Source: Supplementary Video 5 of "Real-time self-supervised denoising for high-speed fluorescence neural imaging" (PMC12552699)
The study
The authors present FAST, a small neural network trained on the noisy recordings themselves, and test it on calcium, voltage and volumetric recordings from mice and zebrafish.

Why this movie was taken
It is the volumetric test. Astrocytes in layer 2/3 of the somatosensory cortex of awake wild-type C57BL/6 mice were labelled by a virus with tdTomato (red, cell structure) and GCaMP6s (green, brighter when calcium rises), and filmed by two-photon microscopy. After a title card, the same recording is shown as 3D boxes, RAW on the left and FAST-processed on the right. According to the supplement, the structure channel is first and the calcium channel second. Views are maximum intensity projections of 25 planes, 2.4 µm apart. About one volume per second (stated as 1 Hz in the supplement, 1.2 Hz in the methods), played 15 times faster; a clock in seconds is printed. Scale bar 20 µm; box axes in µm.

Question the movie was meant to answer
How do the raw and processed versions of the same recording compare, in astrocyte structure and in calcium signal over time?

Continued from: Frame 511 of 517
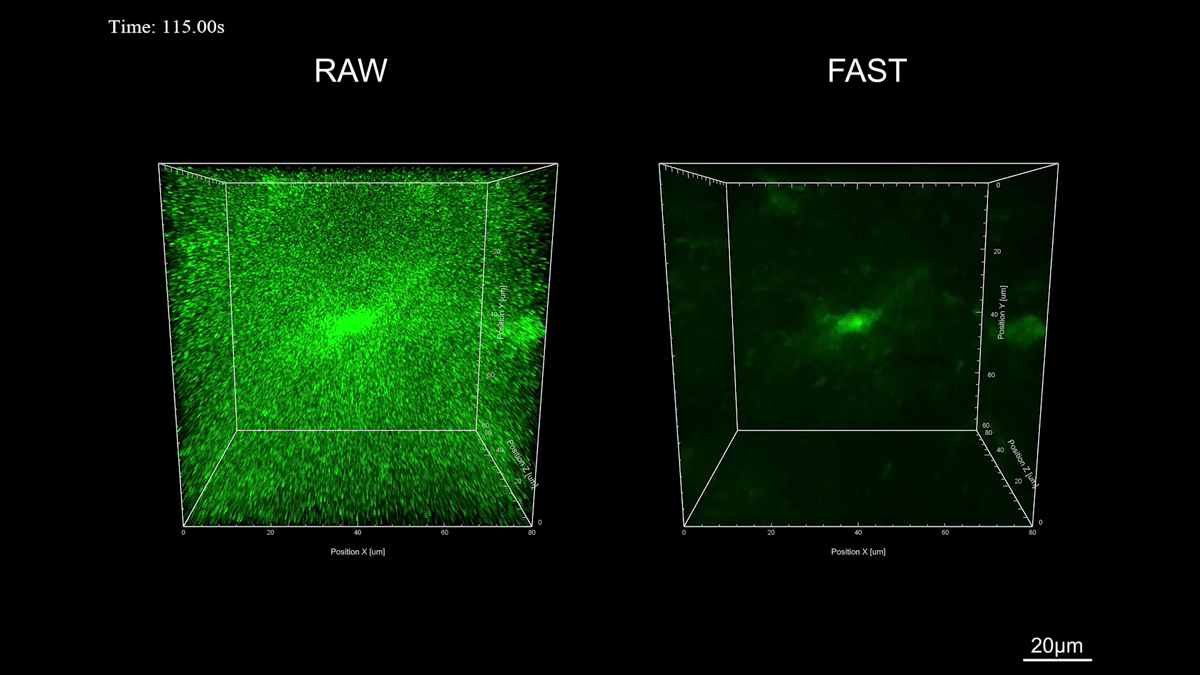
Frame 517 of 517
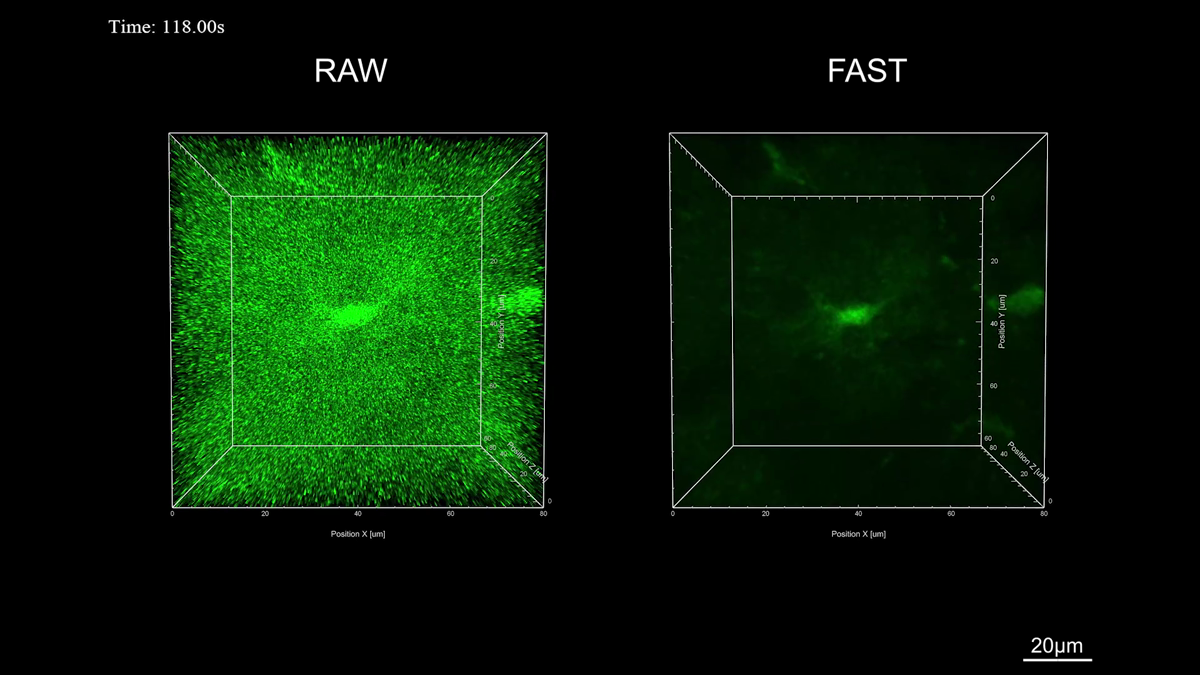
The astrocyte ends at rest, with no new calcium event visible in the last 3 s. In FAST the soma and spongework hold level. RAW brightens slightly at 115 s along a branch and around the soma, but it brightens at least as much outside the territory, so this follows the tipping view rather than renewed release. The edge neighbour holds steady, and the separate process emerging near the far boundary is exposed by the tilt in both versions. Staying quiet for several seconds after recovery suggests that release has stopped and that pumps are holding calcium low.

Across the recording, the astrocyte alternates between quiet periods, local events and cell-wide rises, two of them only about 12 s apart, plus one weaker rise mainly in the spongework. RAW supports the main rises and better keeps brief timing, whereas FAST better reveals which soma and processes carry calcium but shows onsets about a volume early and weakens single-volume events. Without behaviour or receptor data, the trigger remains unknown.

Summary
Cortical astrocytes sense transmitters through receptors that, in other work, drive IP3-dependent calcium release, which SERCA pumps and export then reverse. tdTomato shows one protoplasmic astrocyte with a compact soma, several main branches and a spongework territory roughly 50 µm wide. It has no running clock and changes only as the view turns, so it shows viewpoints rather than structural change.

GCaMP6s shows the astrocyte already active at 0 s and dimming over the next few seconds. Local events followed: a process patch at about 5–10 s, one of uncertain ownership peaking near 20 s, a process patch at 45–46 s and one close to the soma at 58–61 s. A weaker rise at 73–77 s involved the spongework much more than the soma. Apparent cell-wide rises came at about 48–51 s, 91–96 s and 103–108 s; the edge neighbour joined the last two. Recovery was uneven, with some processes staying bright longer than others, and by 118 s mainly the soma remained visible. Shared input such as noradrenaline could explain the joint rises, but brain motion may add to their abruptness, and no behaviour was shown.

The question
The movie answers partly. For structure, the two versions agree on soma, main branches and neighbours, while FAST removes the grain that hides thinner branches (frames 103, 269). It keeps the axial stretch (frames 227–229), and faint spongework may be lost with the noise. For calcium, both show the main rises and most local events. FAST shows which parts are active when RAW is saturated (frame 475), but that detail cannot be checked there. FAST repeatedly showed onsets about one volume before RAW (18 against 19 s, 48 against 49 s, 91 against 92 s), flattened the 49 s peak (frame 409), and weakened brief events at 82 and 110 s (frames 475, 511), as expected if it blends neighbouring volumes. RAW's overall brightness also jumps with viewpoint. Without ground truth, traces or matched display scaling, accuracy cannot be measured.

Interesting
1. Two apparent cell-wide rises began about 12 s apart (91–92 and 103–104 s), and the second looked no weaker. In other work, astrocytes respond much less to a second run within 30 s (PMC10278990), so recovery here may be quicker or the first rise may not have drained the stores. Confidence is low to moderate, because motion and display saturation could contribute. Motion-corrected GCaMP6s/tdTomato ratios, with locomotion, pupil and noradrenaline-sensor recordings, would test this; IP3R2 knockout would test the source.

2. Processes brightened without a matching soma surge (5–10 s, 45–46 s, 58–61 s), and at 73–77 s much of the spongework did so. Processes may act as semi-independent compartments that recruit the whole cell only above a spatial threshold, as reported for sensory responses (PMC11649242). Confidence is moderate that the compact events are local, lower for the 73–77 s rise, and low on source or, for some, owner. Sparse labelling with faster imaging, in IP3R2 knockouts or without external calcium in slices, would help.

3. Spongework opposite the edge neighbour stayed bright longer after the last rise (106–108 s), and RAW supports this. Release may last longer or clearance be slower there. Confidence is moderate for the pattern, low for the cause. Regional decay constants over many events, then SERCA inhibition in slices, would test it.

